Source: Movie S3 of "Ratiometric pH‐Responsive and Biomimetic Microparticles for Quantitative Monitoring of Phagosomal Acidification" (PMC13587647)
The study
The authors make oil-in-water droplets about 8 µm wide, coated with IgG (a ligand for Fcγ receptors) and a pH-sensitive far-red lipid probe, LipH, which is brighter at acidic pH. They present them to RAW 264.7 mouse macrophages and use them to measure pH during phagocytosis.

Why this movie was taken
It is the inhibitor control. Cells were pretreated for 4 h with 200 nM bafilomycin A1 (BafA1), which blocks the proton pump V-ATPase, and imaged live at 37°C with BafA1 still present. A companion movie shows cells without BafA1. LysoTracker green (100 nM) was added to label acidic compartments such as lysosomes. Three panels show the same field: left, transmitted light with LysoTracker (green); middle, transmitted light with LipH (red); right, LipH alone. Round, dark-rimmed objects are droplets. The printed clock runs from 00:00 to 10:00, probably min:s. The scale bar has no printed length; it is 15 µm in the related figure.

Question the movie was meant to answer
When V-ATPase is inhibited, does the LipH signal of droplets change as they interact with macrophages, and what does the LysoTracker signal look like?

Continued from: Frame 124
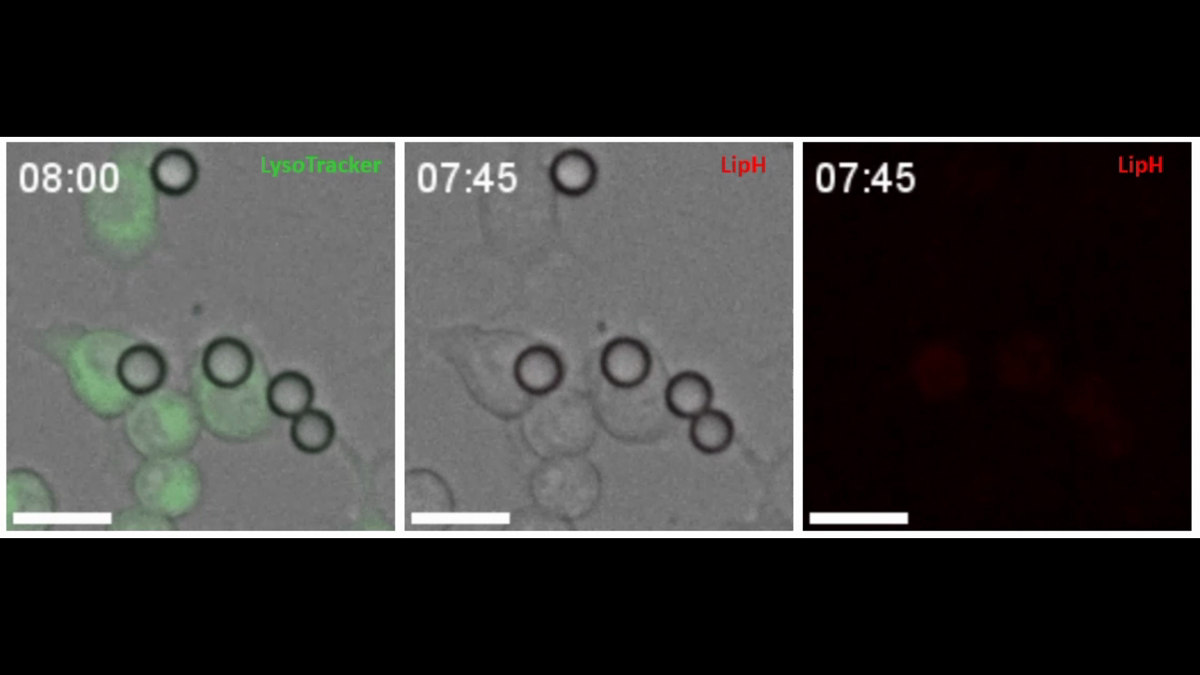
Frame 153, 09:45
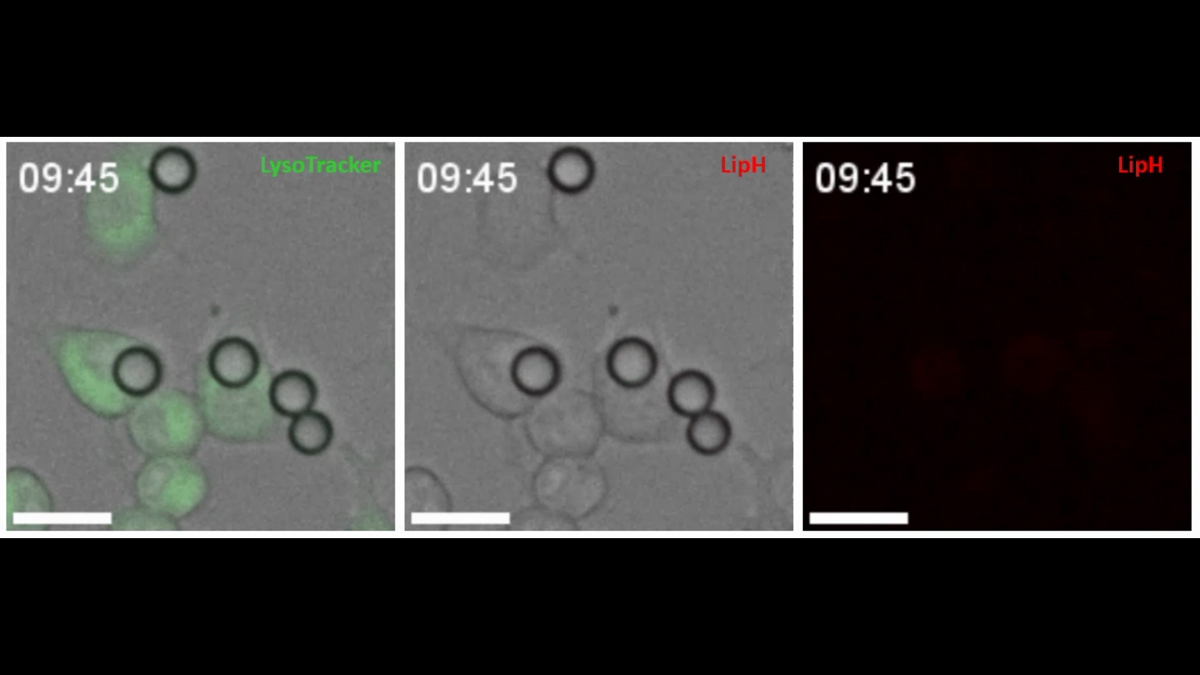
The macrophages have mostly stopped pulling and now hold their droplets in place. The droplet reeled in earlier shifts about 1 µm sideways rather than deeper, and stays at its cell's outer margin between flanking edges. The central droplet moves only about 0.5 µm further over the leftmost cell. This pause could follow completed wrapping or a stalled cup, and this view cannot separate them. The leftmost cell retracts its frayed trailing process into a smooth point, so its cytoskeleton still remodels with V-ATPase blocked.

LipH on the reeled-in droplet stays bright for about a minute, from 08:00 to 09:00, well above its level at the start of the movie. It then falls nearly to background at 09:15, partly recovers at 09:30 and is faint again by 09:45. Its signal also switches between a fuller disc and a dark-centred ring, as expected if the optical section shifts through a surface-coated sphere. An acidifying phagosome should instead stay bright. LysoTracker forms broad perinuclear patches without bright puncta at either droplet. Together these fit a blocked proton pump, although unproven sealing means incomplete uptake could also keep LipH low.

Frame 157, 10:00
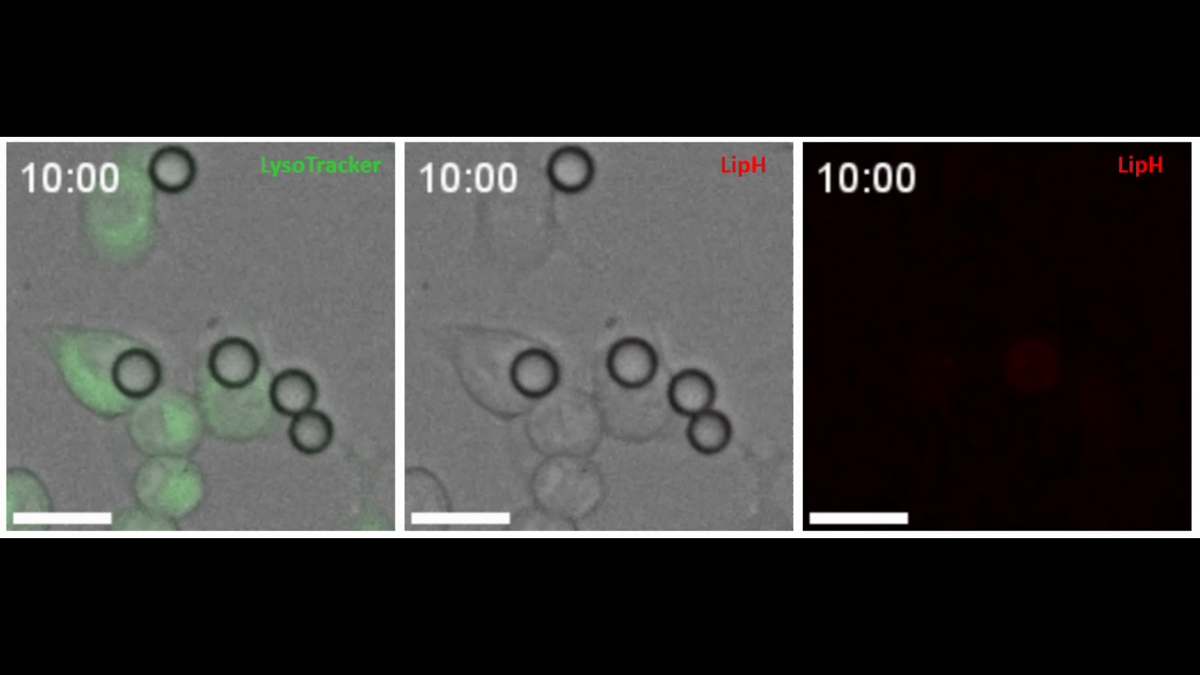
The macrophages keep both droplets in place over these last 15 s, with no further inward pull and no new membrane visible around them. Whether wrapping is complete or a cup has stopped therefore remains unresolved.

LipH on the reeled-in droplet rises again from faint to a fuller, brighter disc, while the central droplet fades to a small patch. Neither droplet moves noticeably in the plane, and cell outlines look no softer than before. Such a jump within one time step still fits a small change in height better than two phagosomes changing pH in opposite directions, but this pair of images cannot prove it. One bright final time point cannot show lasting acidification, as earlier rises on this droplet reversed.

LysoTracker stays diffuse or broadly perinuclear, with no bright puncta at either droplet. Over the ten minutes, cells with V-ATPase inhibited still moved and drew in droplets. LipH on one of them was often above its starting level after 04:15, but it never climbed and stayed up. That fits blocked acidification, although unproven sealing and height changes keep this movie alone from establishing it.

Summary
Macrophages bind IgG-coated droplets through Fcγ receptors, wrap them with actin-driven membrane, and normally acidify the sealed phagosome with V-ATPase. With BafA1 present, these cells kept the mechanical part of that programme, at least up to close apposition or partial wrapping. From 00:00 to about 01:00 they held droplets at their surfaces while edges remodelled. One droplet slumped toward its cell at 01:15 and sprang back by 01:45. That cell then shortened its tapered neck, crept the droplet inward, and pulled it in abruptly between 04:30 and 05:00, when a ruffle appeared on the droplet's outer side. The droplet settled by about 07:00, after a net displacement of roughly 9 µm. The leftmost cell pulled the central droplet about 6 µm over its body, mostly between 04:00 and 08:00. Both movements nearly stopped by 09:45. LipH on untouched droplets faded throughout. On the reeled-in droplet it rose at 04:15 and then swung up and down. LysoTracker remained diffuse or broadly perinuclear.

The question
The movie answers partly. LipH changes, but not as acidification predicts. The touching pair fades steadily to near background while looking the same in transmitted light, which points to bleaching; free droplets fade similarly in the companion movie without BafA1. The reeled-in droplet brightens severalfold at 04:15 and is above its starting level at most later times, yet it drops to or near background at 06:15 and 09:15. Its peak is only about 1.4 times the pair's starting level. In the companion movie a newly handled droplet brightens about twelvefold over some three minutes, to about four times the starting level of free droplets, and then changes by no more than about 5% between images. LysoTracker agrees: here it is weak and smooth, whereas the companion cells show bright, granular acidic compartments. The lack of a ring around droplets says less, because companion cells mostly show patches beside droplets too. Together these support V-ATPase dependence, but sealing is never proven, display settings may differ between movies, and a small or transient pH change is not excluded.

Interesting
First, the reeling cell moved its droplet in steps, with a slump, recoil and rocking before the fast pull. Repeated adhesion and slip, followed by actomyosin contraction, could explain this. The motion is clear; the mechanism is a guess. Imaging LifeAct, with blebbistatin or IgG-free droplets, would test it.

Second, the same cell left the touching pair at its flank while drawing in the single droplet. The pair may be too large a target, poorly engaged, or the cell may have committed to one site. Confidence is low from one example; presenting singles and doublets with matched IgG, in many cells and with or without BafA1, would help.

Third, LipH on the reeled-in droplet jumped at 04:15, before the fast pull, and later swung within 15 s. The swings are clear, and they show no consistent relation to those of the central droplet. Small height changes are likeliest, since the droplet's transmitted brightness shifts faintly in parallel; local pH changes at the contact are a less likely alternative. Confocal stacks with a pH-insensitive lipid dye in the same droplet would separate these.

